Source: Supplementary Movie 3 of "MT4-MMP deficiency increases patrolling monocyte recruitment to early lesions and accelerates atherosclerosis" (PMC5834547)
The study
The authors compare wild-type mice with mice lacking the membrane-anchored protease MT4-MMP, and ask what this protease does in monocytes and macrophages during inflammation and atherosclerosis. One part looks at how patrolling monocytes (CD115+, Ly6C low/negative) behave on inflamed vessel walls, and at the role of αM integrin (Itgam/CD11b).

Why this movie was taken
It is one of four recordings (wild-type or MT4-MMP-null, each with control IgG or Itgam-blocking antibody). This one is a wild-type mouse given the Itgam-blocking antibody (M1/70) intravenously. It is intravital microscopy of the exposed cremaster muscle of an anaesthetised mouse, 4 h after injection of the chemokine CCL2 to inflame the tissue. Labelled antibodies injected into the blood mark CD115 (red) and Ly6C (described as green; it looks cyan in this file). Single panel, 40x water-immersion objective. The printed clock runs from 00:00 to 08:22, most likely minutes:seconds (unit not printed). Scale bar 100 µm.

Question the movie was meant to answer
How do CD115-labelled monocytes behave in the vessels of inflamed wild-type muscle when Itgam is blocked?

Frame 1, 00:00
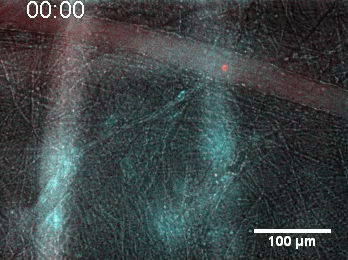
This is the microcirculation of a living cremaster muscle, where blood monocytes meet endothelium that CCL2 has inflamed for 4 hours. Patrolling monocytes (CD115+, Ly6C low or negative) are known from other work to crawl slowly along the vessel lining, often against or across the flow, surveying it for damage. They grip through integrins: LFA-1 carries much of the crawling in resting vessels, while αM (CD11b, paired with β2 as Mac-1) contributes more under inflammation, binding ligands such as ICAM-1. Classical Ly6C-high monocytes instead tend to arrest and leave the blood. Here M1/70 occupies αM, so the test is whether wild-type monocytes still attach, and how far and how straight they crawl without it.

At the start, the vessel in focus, about 35 µm wide, holds one distinct CD115+ cell, round, roughly 8 µm across and without obvious Ly6C signal, fitting a patrolling monocyte. One frame cannot show whether it is adherent, though a freely flowing cell would probably smear. Ly6C signal lies diffusely along two wider, out-of-focus vessels and in a small spot beside a fine capillary-like branch; this is probably endothelial Ly6C or unbound antibody as much as leukocytes. No crowd of adherent CD115+ cells is visible.

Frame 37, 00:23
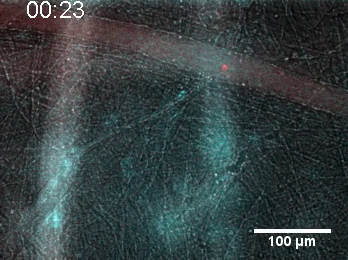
The CD115+ monocyte appears attached to the vessel wall: over these 23 s it stays at the same spot beside the vessel crossing, within about 1 µm, whereas a cell free in flowing blood would have been swept away. This favours adhesion, provided blood is moving here, which these frames do not show directly; a CD115+ macrophage lying just outside the vessel would also stay still, although antibody given into the blood favours a cell in contact with it. If it is an intravascular monocyte, αM blockade has not prevented it from holding on; LFA-1, or α4β1 binding VCAM-1, probably carries the load, although incomplete blockade is possible.

The monocyte does not yet patrol. At the roughly 10–20 µm/min reported for crawling monocytes elsewhere, it would have covered about 4–8 µm. Such cells also pause, so this brief arrest cannot be credited to the antibody. It remains compact, with no clear leading edge. No second CD115+ cell settles nearby, and the Ly6C patches keep their positions, favouring endothelial staining over circulating leukocytes.

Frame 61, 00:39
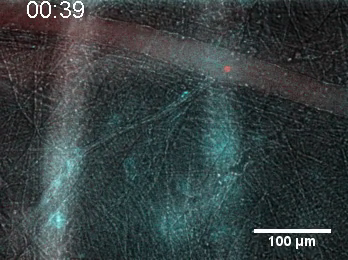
The CD115+ monocyte is still arrested on the vessel wall. It shifts by about 4 µm, but the stationary Ly6C-stained spots on the neighbouring vessels shift by a similar distance in nearly the same direction, so the muscle as a whole is moving, probably from breathing or slow relaxation. Relative to them, the cell gains only 1–2 µm, too little to call crawling. That it travels with the tissue supports firm attachment.

The monocyte has now held for 39 s, in which a cell patrolling at the 10–20 µm/min reported elsewhere would have covered roughly 6–13 µm. It remains round, without a visible leading edge, so it has probably not polarised its actin and integrin contacts for movement. Blocked αM could deny it the traction to advance while other integrins hold it, but an ordinary pause would look the same. No second CD115+ cell attaches.

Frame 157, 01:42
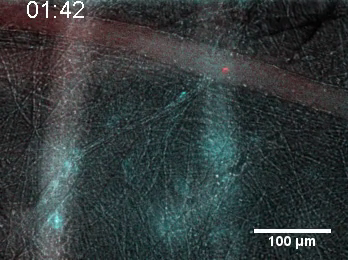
The CD115+ monocyte remains arrested: over another 63 s it moves about 3 µm, but the fixed Ly6C-stained spots drift nearly as far with the muscle, leaving about 1.5 µm of movement of its own. It has now held one site for 1 min 42 s, in which a patrolling cell at the 10–20 µm/min reported elsewhere would have covered 17–34 µm. A short pause is therefore a weaker explanation, though a single cell cannot exclude a long one.

A Ly6C+ leukocyte probably passes through the same vessel at 01:36. A bright Ly6C-stained spot about 7 by 11 µm, without added CD115 signal, appears in the lumen some 85 µm from the monocyte and is absent 1.3 s before and after. This is the first sign that blood is moving here, so the monocyte is probably resisting flow.

Adhesion and crawling seem uncoupled in this cell. Crawling needs new integrin bonds at the front and release at the rear; with αM occupied, the remaining integrins may anchor the monocyte without supporting that cycle, but this is a guess. Its outline looks slightly smaller and flatter, yet tissue focus also shifts, so spreading or polarisation cannot be inferred. No second CD115+ cell is seen attaching.

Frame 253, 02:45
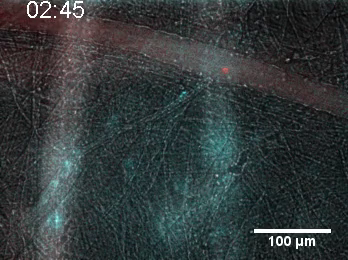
The CD115+ monocyte makes no measurable progress: over these 63 s it and the fixed Ly6C-stained spots both hold position to within about 1 µm, so the muscle is steady and the arrest no longer has to be separated from tissue drift. It has now stayed at one site for 2 min 45 s, in which a cell patrolling at the 10–20 µm/min reported elsewhere would have covered roughly 28–55 µm. It does not creep and return in between, and it stays compact without a visible front.

This strengthens the case for stable anchorage without a crawling cycle, but not for αM blockade as the cause, which needs the IgG recording. A CD115+ perivascular macrophage lying over the vessel, or trapped antibody, also remains possible, although intravenous labelling favours a cell in contact with blood. No other CD115+ cell is seen attaching.

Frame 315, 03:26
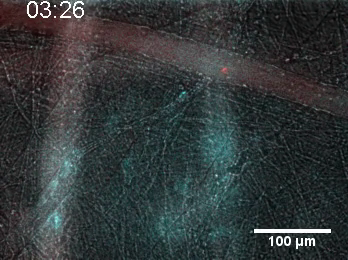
The CD115+ monocyte stays arrested, and the vessel bed around it does not visibly change. Over these 41 s the cell shifts by about 1.5 µm, and the fixed Ly6C-stained spot beside the capillary-like branch shifts by about as much, so less than 1 µm is left as the cell's own movement. It has now held one site for 3 min 26 s, in which patrolling at the 10–20 µm/min reported elsewhere would have carried it roughly 34–69 µm.

Its outline alternates between rounder and slightly notched, but no protrusion persists or points in a consistent direction. This is more likely focus and noise than the cell probing the endothelium, and it gives no sign of a stable leading edge. The remaining integrins could still be anchoring the cell without supporting crawling, but a longer hold by one cell does not show that αM blockade is the cause. No other CD115+ cell is seen attaching.

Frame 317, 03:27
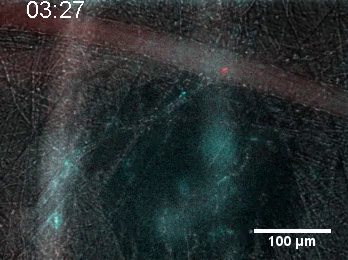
The CD115+ monocyte stays arrested through an abrupt one-second change around it, holding its site to within about 1 µm. The unlabelled tissue below its vessel suddenly darkens and loses its fine fibre texture across a rounded area roughly 225–260 µm wide, while the Ly6C-stained vessels and the spot beside the capillary-like branch keep their positions. The Ly6C signal that stands above this unlabelled contrast hardly changes, so the loss falls on the tissue contrast alone. A bubble or fluid shift in the light path, or a slight local lift of the muscle surface, probably explains it; bleeding, oedema or a burst of leukocyte recruitment would be hard to reconcile with this speed and the unmoved labelled structures.

The Ly6C patches look smoother and stand out more because the overlying texture has gone, which is not evidence of more Ly6C. Straight beaded lines, probably capillaries or fibres previously hidden by that texture, now show between the capillary-like branch and the wide Ly6C-stained vessel. The short streak near the other blurred vessel was already there before the darkening, so it is a fixed structure and not a passing cell. The change says nothing about αM function.

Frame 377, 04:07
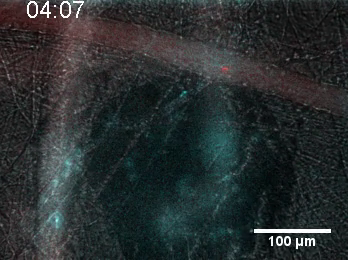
The CD115+ monocyte stays arrested. It shifts by 1–2 µm over these 40 s, as does the fixed Ly6C-stained spot beside the capillary-like branch, leaving no measurable crawling. It has held one site for 4 min 7 s, in which patrolling at the 10–20 µm/min reported elsewhere would have covered about 41–82 µm. Its outline is now flatter across the vessel, but it was rounder seconds earlier and no front persists, so it has probably not polarised. Anchorage without a crawling cycle still fits αM blockade, but one cell without its IgG control cannot show it.

The unlabelled tissue has stayed dark for 40 s. The area without texture creeps only a few micrometres toward the wide Ly6C-stained vessel without enlarging overall, so a bubble, fluid film or surface lift that stays in place fits better than a passing ripple or spreading oedema. The short streak keeps its place beside the blurred vessel, as expected of a capillary segment or fibre. No other CD115+ cell is seen attaching.

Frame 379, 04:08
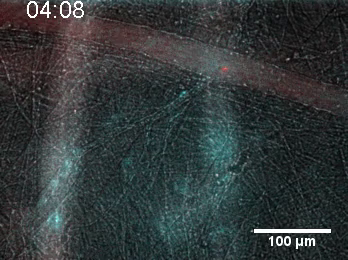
The CD115+ monocyte stays arrested on the same stretch of vessel, within about 1 µm, while the unlabelled tissue below it regains its brightness and fine fibre texture within one second. The fibre pattern that returns closely matches the one seen before the darkening. Tissue that had bled or swollen could not clear this fast and this completely, so the 41 s darkening was an optical disturbance, probably a bubble or fluid in the light path that has now gone, or a surface lift that has settled.

The fibres and the fine paired lines of the capillary-like branch reappear, with its Ly6C-stained spot still in place, so the vascular bed was not visibly rearranged. The short streak beside the blurred vessel now belongs to longer, fine parallel lines, again a fixed capillary or fibre. Two small bright unlabelled dots nearby, also present before the darkening, could be stationary cells or debris. The monocyte's hold outlasted the disturbance, but this adds nothing about αM.

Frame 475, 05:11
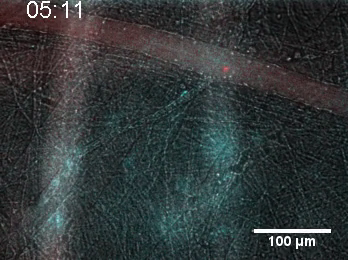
The CD115+ monocyte stays arrested, and the vessel bed around it does not visibly rearrange. Over these 63 s the cell shifts by about 1.5 µm, and the fixed Ly6C-stained spot beside the capillary-like branch shifts about as far in the same direction, so the muscle's drift accounts for the movement. The cell has now held one site for 5 min 11 s, in which patrolling at the 10–20 µm/min reported elsewhere would have covered roughly 52–104 µm. It ends rounder than at 04:08, with no lasting front, so there is still no sign of polarisation.

Anchorage by the remaining integrins without a crawling cycle still fits, as does a fixed CD115+ perivascular cell; neither gains ground here. The Ly6C patches persist in place, again favouring vessel-associated staining over passing leukocytes, but they have faded gradually since the start, to roughly half along one wide vessel and three quarters along the other. Bleaching of stationary dye or clearance of unbound antibody would explain this better than cells leaving one by one. At least one of the unlabelled dots beside the blurred vessel also stays, so it is not flowing with blood. No other CD115+ cell is seen attaching.

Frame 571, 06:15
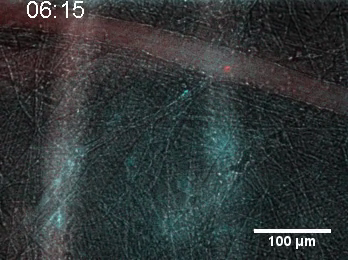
The CD115+ monocyte stays arrested while the muscle jolts beneath it. Between 05:11 and 05:18 the cell, the Ly6C-stained spot beside the capillary-like branch and the vessel's unlabelled texture all move about 3 µm in the same direction, finishing a slide that began about 10 s earlier, and then relax slowly. By 06:15 the cell is about 2 µm from its 05:11 position and the spot about the same, so no crawling remains. The cell has held one site for 6 min 15 s, in which patrolling at the 10–20 µm/min reported elsewhere would have covered roughly 63–125 µm, much of the vessel length in view. Its CD115 signal now looks slightly hollow, which could be surface staining near focus, but no front forms.

Small Ly6C-bright spots within the wide blurred vessel also keep their places. Earlier notes used such persistence to favour endothelial staining; it excludes passing cells, but arrested Ly6C+ leukocytes would stay still too, so both remain possible. No other CD115+ cell is seen attaching, and αM's role still depends on the IgG recording.

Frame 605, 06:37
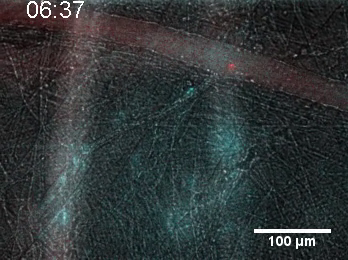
The CD115+ monocyte stays arrested while the muscle beneath it shifts. It holds still from 06:15 to about 06:33, then moves roughly 5–6 µm by 06:37. The Ly6C-stained spot beside the capillary-like branch and those within the wide blurred vessel move about 6–7 µm the same way in the same few seconds, leaving only about 1 µm for the cell itself. That step, near 90 µm/min, is also several times faster than the crawling reported elsewhere; a muscle twitch, breath or slip of the preparation probably caused it.

Because the cell travels with its vessel, the step again supports attachment, but a perivascular CD115+ cell would be carried along too. Its ragged outline at 06:37 coincides with altered fibre texture, so a focus change is likelier than a new protrusion. The Ly6C spots keep their arrangement, and no other CD115+ cell is seen attaching.

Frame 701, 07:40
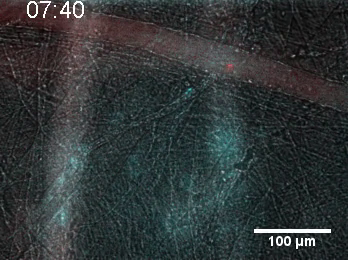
The CD115+ monocyte stays arrested, and the vessel bed shows no clear change. Over these 63 s the cell shifts by about 2 µm, and the Ly6C-stained spots beside the capillary-like branch and in the wide blurred vessel move about as far the same way, so slow drift of the muscle accounts for it. The cell has held one site for 7 min 40 s, in which patrolling at the 10–20 µm/min reported elsewhere would have covered roughly 77–153 µm.

The muscle has not returned most of its 5–7 µm step, so a slip or lasting relaxation now explains that step better than the breath or brief twitch suggested at 06:37. The cell is compact again, which supports reading its ragged outline then as focus rather than a protrusion. Prolonged anchorage without crawling still fits αM blockade, but also a naturally arrested monocyte or a perivascular CD115+ cell. No other CD115+ cell is seen attaching.

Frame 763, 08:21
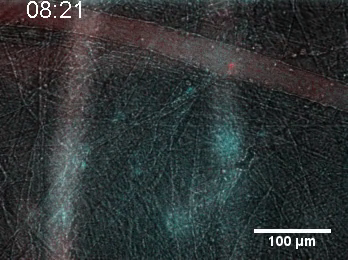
The CD115+ monocyte stays arrested to essentially the end of the recording. It shifts about 2 µm over these 41 s, and the Ly6C-stained spot by the capillary-like branch shifts about 1 µm, leaving no clear crawling. It has held one site for 8 min 21 s, in which patrolling at the 10–20 µm/min reported elsewhere would have covered roughly 84–167 µm.

At 08:01 a compact Ly6C-bright spot, about 6–7 µm across, sits about 12 µm from the monocyte over the same vessel, absent 1.3 s before and after. It stands well above the background, as did the one in this vessel at 01:36, so it is probably a second Ly6C+ leukocyte passing, or tethering for less than 3 s. Blood is therefore probably still moving past the monocyte.

At 08:12 several Ly6C spots fade or sharpen together across the muscle, return a second later, and change again by 08:17–08:18. A shift in focal depth explains this better than leukocytes arriving, and also the monocyte's altered outline. Wild-type attachment without patrolling fits αM blockade, but one cell, possibly perivascular, cannot establish it without the IgG recording.

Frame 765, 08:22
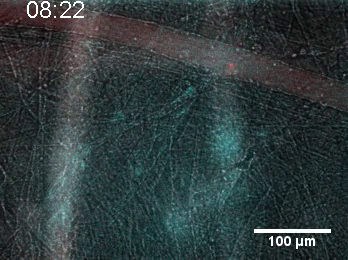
The CD115+ monocyte ends the recording still arrested. In this last second both the cell and the fixed Ly6C-stained spots hold position to within about 1 µm. One second is too short to show crawling, so this adds no new test, but the cell's net result stands: no clear crawling of its own in 8 min 22 s.

Its CD115 signal now looks like a compact spot with a fainter patch beside it. Diffuse Ly6C signal strengthens slightly across the whole muscle at the same moment, so focus or signal noise explains both better than a new protrusion or freshly bound antibody.

Overall, this wild-type vessel shows one CD115+ cell holding on without patrolling while αM is blocked. That would fit other integrins anchoring the cell while αM is needed for crawling, but this is a guess: a naturally arrested monocyte or a perivascular CD115+ cell would look the same, and only the IgG recording and more cells could separate them.

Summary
Blood monocytes survey inflamed vessels by gripping the endothelium through integrins. Crawling also needs new bonds at the front and release at the rear, so a cell can hold on without advancing. Here αM was blocked in a wild-type muscle 4 h after CCL2. One CD115+ cell without obvious Ly6C, as expected of a patrolling monocyte, kept its site from 00:00 to 08:22. It ended about 3 µm from its start relative to the tissue, under half a cell diameter, and showed no lasting leading edge. When the muscle slid about 5 µm around 05:11 and 6–7 µm at 06:33–06:37, the cell moved with it, consistent with attachment. Ly6C-bright, cell-sized spots appeared briefly in the same vessel at 01:36 and 08:01, probably passing leukocytes, so blood was probably moving. Darkening of unlabelled tissue at 03:27, reversed at 04:08 with the same fibre pattern, was optical. No other CD115+ cell was seen attaching. Which integrin anchors the cell is unknown; LFA-1 is a guess.

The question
The movie answers it partly. With Itgam blocked, the only distinct CD115+ cell in view stays attached and does not clearly crawl. The frames at 00:00, 02:45, 04:07 and 08:22 show it on the same stretch of vessel, and 06:37 shows it carried along with the tissue. At the 10–20 µm/min typical of several microvascular beds (PMC5742122), it would have covered roughly 84–167 µm. In the study's wild-type IgG recording, one CD115+ cell did crawl, about 50 µm net in 11 min at roughly 7 µm/min along its path, a rate that would give about 60 µm here. A second IgG cell moved roughly 25 µm in 2 min and then only about 10 µm in the next 8 min, so long holds also occur without blockade. The contrast fits αM being needed for crawling more than for holding on, but one cell does not show it: it could be in a natural pause or perivascular, and blockade was not verified. Many more cells under both antibodies are needed, and the null mice to judge MT4-MMP.

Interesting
First, the CD115+ cell holds where a deeper vessel crosses, or perhaps joins, its own. Local flow or adhesion ligands there could favour arrest. Confidence is low, with one cell and no depth information. Mapping arrest sites in three dimensions, with ICAM-1 staining and flow tracers, would test this.

Second, Ly6C signal stays in patches along the wider blurred vessels but is weak in the vessel carrying the cell, and the patches fade over 8 min, by about a quarter in one vessel and two thirds in the other. Mouse endothelium expresses Ly6C, in retina in arteries, veins and capillaries alike (PMC8744623), so focal depth or arrested Ly6C+ leukocytes may explain the patchiness, and bleaching or antibody clearance the fading. The positions and the fading are fairly certain; their causes are not. CD31 and CD45 co-staining, an isotype control and z-stacks would separate these.

Third, no further CD115+ cell is seen settling in over 8 min despite CCL2, although Ly6C-bright cells probably pass. αM blockade might reduce new attachment, or CD115+ monocytes might be scarce here or weakly labelled. Confidence in any cause is low. Blood monocyte counts and attachment rates in many vessels, with IgG or M1/70, would test it.

